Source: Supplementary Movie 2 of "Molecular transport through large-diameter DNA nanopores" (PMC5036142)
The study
The authors build membrane channels from folded DNA (DNA origami) and test them in artificial lipid membranes by electrical recording, electron microscopy and dye assays on giant unilamellar vesicles (GUVs). No living cells are filmed. The channel used here, the T pore, is a flat plate carrying membrane-binding groups, with a hollow stem and a central pore about 4 nm wide.

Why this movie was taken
It belongs to a dye assay in which T pores are added at time 0 to the solution outside a surface-immobilised GUV. The GUV is first filled with buffer without dye. The outside solution contains a small dye, Atto 633 (shown in Movie 1, same vesicle), and a bulky fluorescein-dextran (nominal radius 14.7 nm). This movie shows the fluorescein channel by confocal microscopy, displayed in yellow: brighter means more fluorescein-dextran. Single panel; the printed clock runs from 00:05 to 06:00, read as hours:minutes, so about 5 min per frame. Scale bar 10 µm.

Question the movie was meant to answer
How is the fluorescein-dextran distributed inside and outside the vesicle over time after T pores are added, and does this change?

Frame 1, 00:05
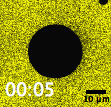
The system is a cell-free compartment: a giant vesicle whose lipid bilayer separates a buffer-filled lumen from a bath of fluorescein-dextran. A bilayer's oily core normally blocks large, hydrophilic polymers, so dextran can enter only through a pore, a defect or a rupture. T pores added to the bath should dock by their membrane-binding plates and push their hollow stems through the bilayer, opening water-filled channels about 4 nm wide. Dextran with a nominal radius of 14.7 nm, roughly 29 nm across, should be too bulky for that lumen, although a flexible polymer is not a rigid ball. The dextran therefore tests whether the membrane stays otherwise intact, while the small Atto 633 dye in Movie 1 tests for open pores.

Five minutes after pore addition, the vesicle excludes dextran: its lumen, about 27 µm across, is dark against the bright bath, with a sharp, round boundary where the unlabelled membrane must lie. A smaller dark body at the field's edge, probably another vesicle, also excludes it. Dextran that got in would probably spread across the lumen within a minute, so a leak should appear as an overall rise. The lumen is clipped to one uniform dark level, however, so a trace of dextran would not show, and this frame cannot tell whether any T pores have inserted yet.

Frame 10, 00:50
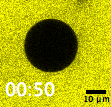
The membrane still holds the fluorescein-dextran out 50 minutes after T pores were added. The lumen remains far darker than the bath right up to the boundary, and the vesicle stays round and about 27 µm across, so the bilayer has not ruptured or visibly lost area or volume.

The lumen is featureless black through 00:30. A faint, grainy signal then fills it in one step at 00:35, at about 3% of the bath level, and stays there. The contrast scale of the picture changes at the same step, and the earlier lumen was clipped, so the grain is probably background that the display had been hiding rather than dextran arriving. Atto 633 supports this: in Movie 1 it shows no jump at 00:35 and remains below a tenth of its bath level at 00:50. A dextran-sized opening would have admitted the smaller dye first.

The vesicle therefore still behaves as a closed membrane. Its exclusion of dextran is not yet evidence of size selection, because the small dye is also still outside.

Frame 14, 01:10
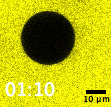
The bilayer continues to exclude the fluorescein-dextran, now 70 minutes after T pores were added, so no pathway wide enough for sustained dextran entry has become apparent. The lumen stays nearly black while the bath grows slightly brighter, and its faint grain shows no clear progressive rise. That stability weakens the idea of a continuing slow leak, although it still allows a small, early entry that has since stopped. The slightly stronger haze just inside the membrane is probably out-of-focus bath light, since dextran that had entered should diffuse through the whole lumen between frames.

The vesicle shifts about 4 µm over these 20 minutes but remains round and about 27 µm across. Stage drift or movement on its surface attachment could explain the shift; neither requires a change in permeability. The unchanged size argues against large net water loss or swelling, and the intact boundary against rupture. Any T pores that have inserted have done so without opening a lasting, dextran-sized defect.

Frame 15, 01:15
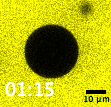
The bilayer keeps the fluorescein-dextran out through 75 minutes: the lumen is as dark as five minutes ago, with no overall rise and no bright streak or patch at the boundary to suggest a local breach. The vesicle is displaced by about 7 µm, more in this one interval than over the previous 20 minutes, yet it stays round and about 27 µm across. Whatever moved it did not visibly tear or deform the membrane.

A small, blurred body that partly excludes dextran now lies in the bath nearby. The same displacement would place it just beyond the field at 01:10, where only a faint shadow reached the edge, so a stage shift or refocusing step probably moved the whole view; this favours drift over the vesicle rolling on its attachment. The body is probably a small vesicle or debris mostly outside the optical section, so its partial darkness need not mean dextran has leaked into it.

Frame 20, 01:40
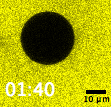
The bilayer still excludes the fluorescein-dextran 100 minutes after T pores were added, so no wider defect has persisted. The lumen shows only its faint, steady grain, about 3% of the bath level, without a progressive rise, while the vesicle stays round and about 27 µm across. The bath looks slightly dimmer and grainier by 01:40. Uptake by the vesicle cannot explain this, because the lumen gained no matching signal and its volume is tiny beside the bath, so a change in focus, illumination or detection is likelier.

The vesicle shifts back and forth, ending about 7 µm from its 01:15 position. The small neighbouring body keeps nearly the same place relative to the vesicle through these shifts, so the whole view is moving. The picture at 01:25 repeats the one at 01:20 moved by about 1 µm, so some of the apparent motion comes from framing, and 01:25 adds no independent reading. The body fades between 01:15 and 01:30, but by 01:40 the shift alone would carry it past the edge of the field. Its contrast also fell and recovered before 01:15, which fits movement through the focal plane better than dextran leaking into it.

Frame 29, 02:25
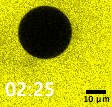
The bilayer still keeps the fluorescein-dextran out at 145 minutes. The lumen's faint grain only flickers between frames, at about 3% of the bath level, with no clear progressive rise over these 45 minutes. Any T pores docked on the membrane have therefore not damaged the lipid around them enough to admit visible amounts of this polymer.

Movie 1 shows that the same lumen is still dark to Atto 633 at 02:25, at about a tenth of the bath level after only a slow, slight rise. Few if any channels can have been passing the dye, so the dextran barrier still reflects an almost closed membrane rather than selection by many open pores. The vesicle stays round and about 27 µm across, as a vesicle in near osmotic balance would.

The vesicle moves about 3 µm, mostly by 01:45, then stays nearly in place, as residual drift would produce. A diffuse, slightly dimmer patch of bath beside it persists from 01:45. It is probably an out-of-focus body or shading rather than local dextran depletion, which diffusion would erase.

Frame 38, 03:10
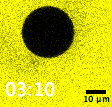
The vesicle's permeability changes abruptly between 02:40 and 02:45. The whole lumen brightens evenly from about 3% to 9% of the bath level, with no change in bath brightness or contrast scale, so this is a real rise in signal. The vesicle's section narrows from 27.0 to 26.3 µm in the same interval, and in Movie 1 Atto 633 jumps from about 10% to 92% of its bath level inside this vesicle.

The membrane still keeps most dextran out, but two explanations fit. Many T pores may have become passable together, with the fluorescein rise coming from small or free labelled material, or from Atto 633 spilling into this channel. Alternatively, a wider defect opened briefly and resealed: the slow-diffusing polymer would enter only a little while the small dye equilibrated, and the vesicle could lose volume and area. Refocusing could also narrow the section, but would not fill it with dye. A particle near the vesicle at 02:40, dark here and bright in Movie 1, has no shown role.

The blacker lumen from 02:50 is misleading, because the display's black level was raised. Allowing for that, and assuming an unchanged bath, the luminal signal is about 12% of the bath level and roughly steady to 03:10, so a lasting dextran-sized opening is unlikely.

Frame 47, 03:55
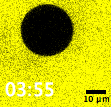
The bilayer still keeps most fluorescein-dextran out 235 minutes after T pores were added. The luminal grain strengthens at 03:40, weakens by 03:45 and is sparse again by 03:55, but these swings follow frame-to-frame changes in the display's black level. Corrected for that, the luminal signal stays near 12% of the bath level, so whatever entered at 02:45 has neither cleared nor clearly increased. An opening still wide enough for dextran would have gone on filling the vesicle. The even grey lift of the lumen at 03:35, with a duller bath, is a one-frame display change.

The vesicle stays round and close to 26.5 µm across while it drifts only about 1 µm. The narrowing at 02:45 was therefore a single step, as refocusing or one brief loss of contents would leave, rather than the start of continuing osmotic shrinkage.

In Movie 1, Atto 633 in this lumen slips from about 98% to 94% of a steady bath over the same 45 minutes. Dye is probably bleaching inside without being fully replaced, which suggests that the membrane is now much less open than when it filled within five minutes.

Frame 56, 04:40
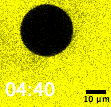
The bilayer still excludes most fluorescein-dextran 280 minutes after T pores were added, with no second step like that at 02:45. The luminal grain is denser at 04:00, 04:10 and 04:25-04:30, but sparse at 04:15 and again by 04:35-04:40. It looks denser in frames with a lower black level, and the corrected luminal signal stays at about 11-13% of the bath level, so there is no sign that dextran is building up.

The vesicle drifts less than about 1 µm, stays round and remains about 26.5 µm across. The lack of further shrinkage weakens the idea of continuing osmotic water loss, and any T pores and their anchors have not visibly destabilised the lipid again.

This steadiness has limits as evidence. Much of the lumen now lies below the display's black level, so its signal can only be estimated, and repeated imaging could bleach a very slow inward trickle. What the frames rule out is further substantial entry.

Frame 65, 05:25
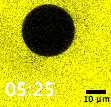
The bilayer still excludes most fluorescein-dextran 325 minutes after T pores were added, so these 45 minutes bring no further breach. The faint luminal grain is dense at 05:10, nearly gone at 05:15, dense again at 05:20 and moderate at 05:25. Material inside a nearly closed vesicle could not leave and return within minutes.

The bath also looks duller when the luminal grain is strongest, at 05:10 and 05:20, and brighter when the lumen darkens, at 05:15. Exchange across the membrane cannot explain this opposite change, because the lumen holds far too little volume to deplete the bath. Changes in display contrast do explain it: with them removed, the luminal signal holds at about 11% of the bath level.

The vesicle remains round and about 26.5-26.8 µm across, drifting only about 1 µm, so there is still no sign of continuing osmotic water loss. Any inserted T pores and their anchors leave the surrounding lipid closed to further substantial dextran entry.

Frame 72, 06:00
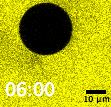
The bilayer still keeps most fluorescein-dextran out six hours after T pores were added, so the recording ends without further visible entry. The lumen's grain thins by 05:35, returns at 05:40, nearly vanishes at 05:45, returns at 05:50 and is sparse by 06:00. It follows the display's changing contrast, and the corrected luminal signal is about 10-11% of the bath level. The bath itself looks duller at 06:00, while the lumen stays dark. A drop in overall signal, from focus, illumination or display, is likelier here than dextran moving across the membrane.

The vesicle drifts about 1.5 µm, stays round and remains about 26.5 µm across, giving no sign of late osmotic collapse or swelling. The membrane has therefore remained a barrier to most bulky polymer, even after the abrupt change at 02:45.

In Movie 1, Atto 633 filled this same lumen at that moment, then fell slowly to about 84% of the bath by 06:00. The contrast between small dye and polymer fits passage through narrow pores. The dye's slow decline and the small fluorescein step also fit a brief opening that resealed, and this channel cannot decide between them.

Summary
This cell-free system is a lipid vesicle filled with dye-free buffer, sitting in a bath of fluorescein-dextran. Its bilayer blocks large hydrophilic polymers. T pores should dock by their plates and insert hollow stems, opening channels about 4 nm wide that pass small solutes but probably exclude a dextran coil of 14.7 nm radius. A lasting wider defect or a rupture would let the polymer fill the lumen.

That did not happen. The lumen, about 27 µm across, was dark at 00:05. Its faint grain, about 3% of the bath level, appeared at 00:35 with a display change and barely rose through 02:40. Between 02:40 and 02:45 the membrane changed: luminal fluorescein rose to about 9% of the bath level, the section narrowed to 26.3 µm, and in Movie 1 Atto 633 filled the same lumen. Later frames were displayed with a higher, varying black level, which hides the signal and makes it flicker. Corrected for this, it was about 12% at 02:50-03:10 and 10-11% at 06:00. Most polymer stayed outside for six hours.

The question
Most fluorescein-dextran stays outside the vesicle throughout, and the lumen never approaches the bath. The distribution does change slightly, once, at 02:45, when the luminal signal steps up by about 6% of the bath level. It then persists at an estimated 10-12% without progressive filling, assuming an unchanged bath.

The movie therefore answers the question for bulk entry, but not for small amounts. The step could be some dextran, smaller labelled material or spill-over from Atto 633. Atto 633 entered the same lumen to nearly the bath level by 02:45 in Movie 1, which fits size-selective passage. In a similar assay with a 9 nm DNA pore, filling with small dye within one 10 min frame while 500 kDa dextran stayed out was read as pore transport (PMC6906287). One vesicle, with no pore-free control here, cannot exclude a brief defect. The frame at 01:25 repeats that at 01:20 and adds nothing.

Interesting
1. Small-dye entry, the fluorescein step and the narrower section fall in one five-minute interval. A short-lived opening would explain all three: transient membrane pores that reseal after releasing part of the contents are known in tense vesicles (PMC4197780). The slower dextran would enter only partly, and a real narrowing of 2-3% would mean about 8% volume loss. Confidence is moderate that the signal step is real, low in its cause, because refocusing could narrow the section. Imaging every few seconds, with z-stacks and pore-free controls, would test it.

2. After filling, luminal Atto 633 in Movie 1 falls from 99% to 84% of a steady bath by 06:00. If this is bleaching without replacement, few channels stayed open. Confidence is moderate to low. Bleaching the lumen and measuring its recovery would test it directly.

3. Dextran forms no bright rim at the membrane, whereas Atto 633 shows one once it has entered. Dextran therefore probably does not accumulate strongly on the lipid or docked DNA plates. Confidence is moderate, as sparse binding would be missed. A membrane label with line profiles in both channels would test this.

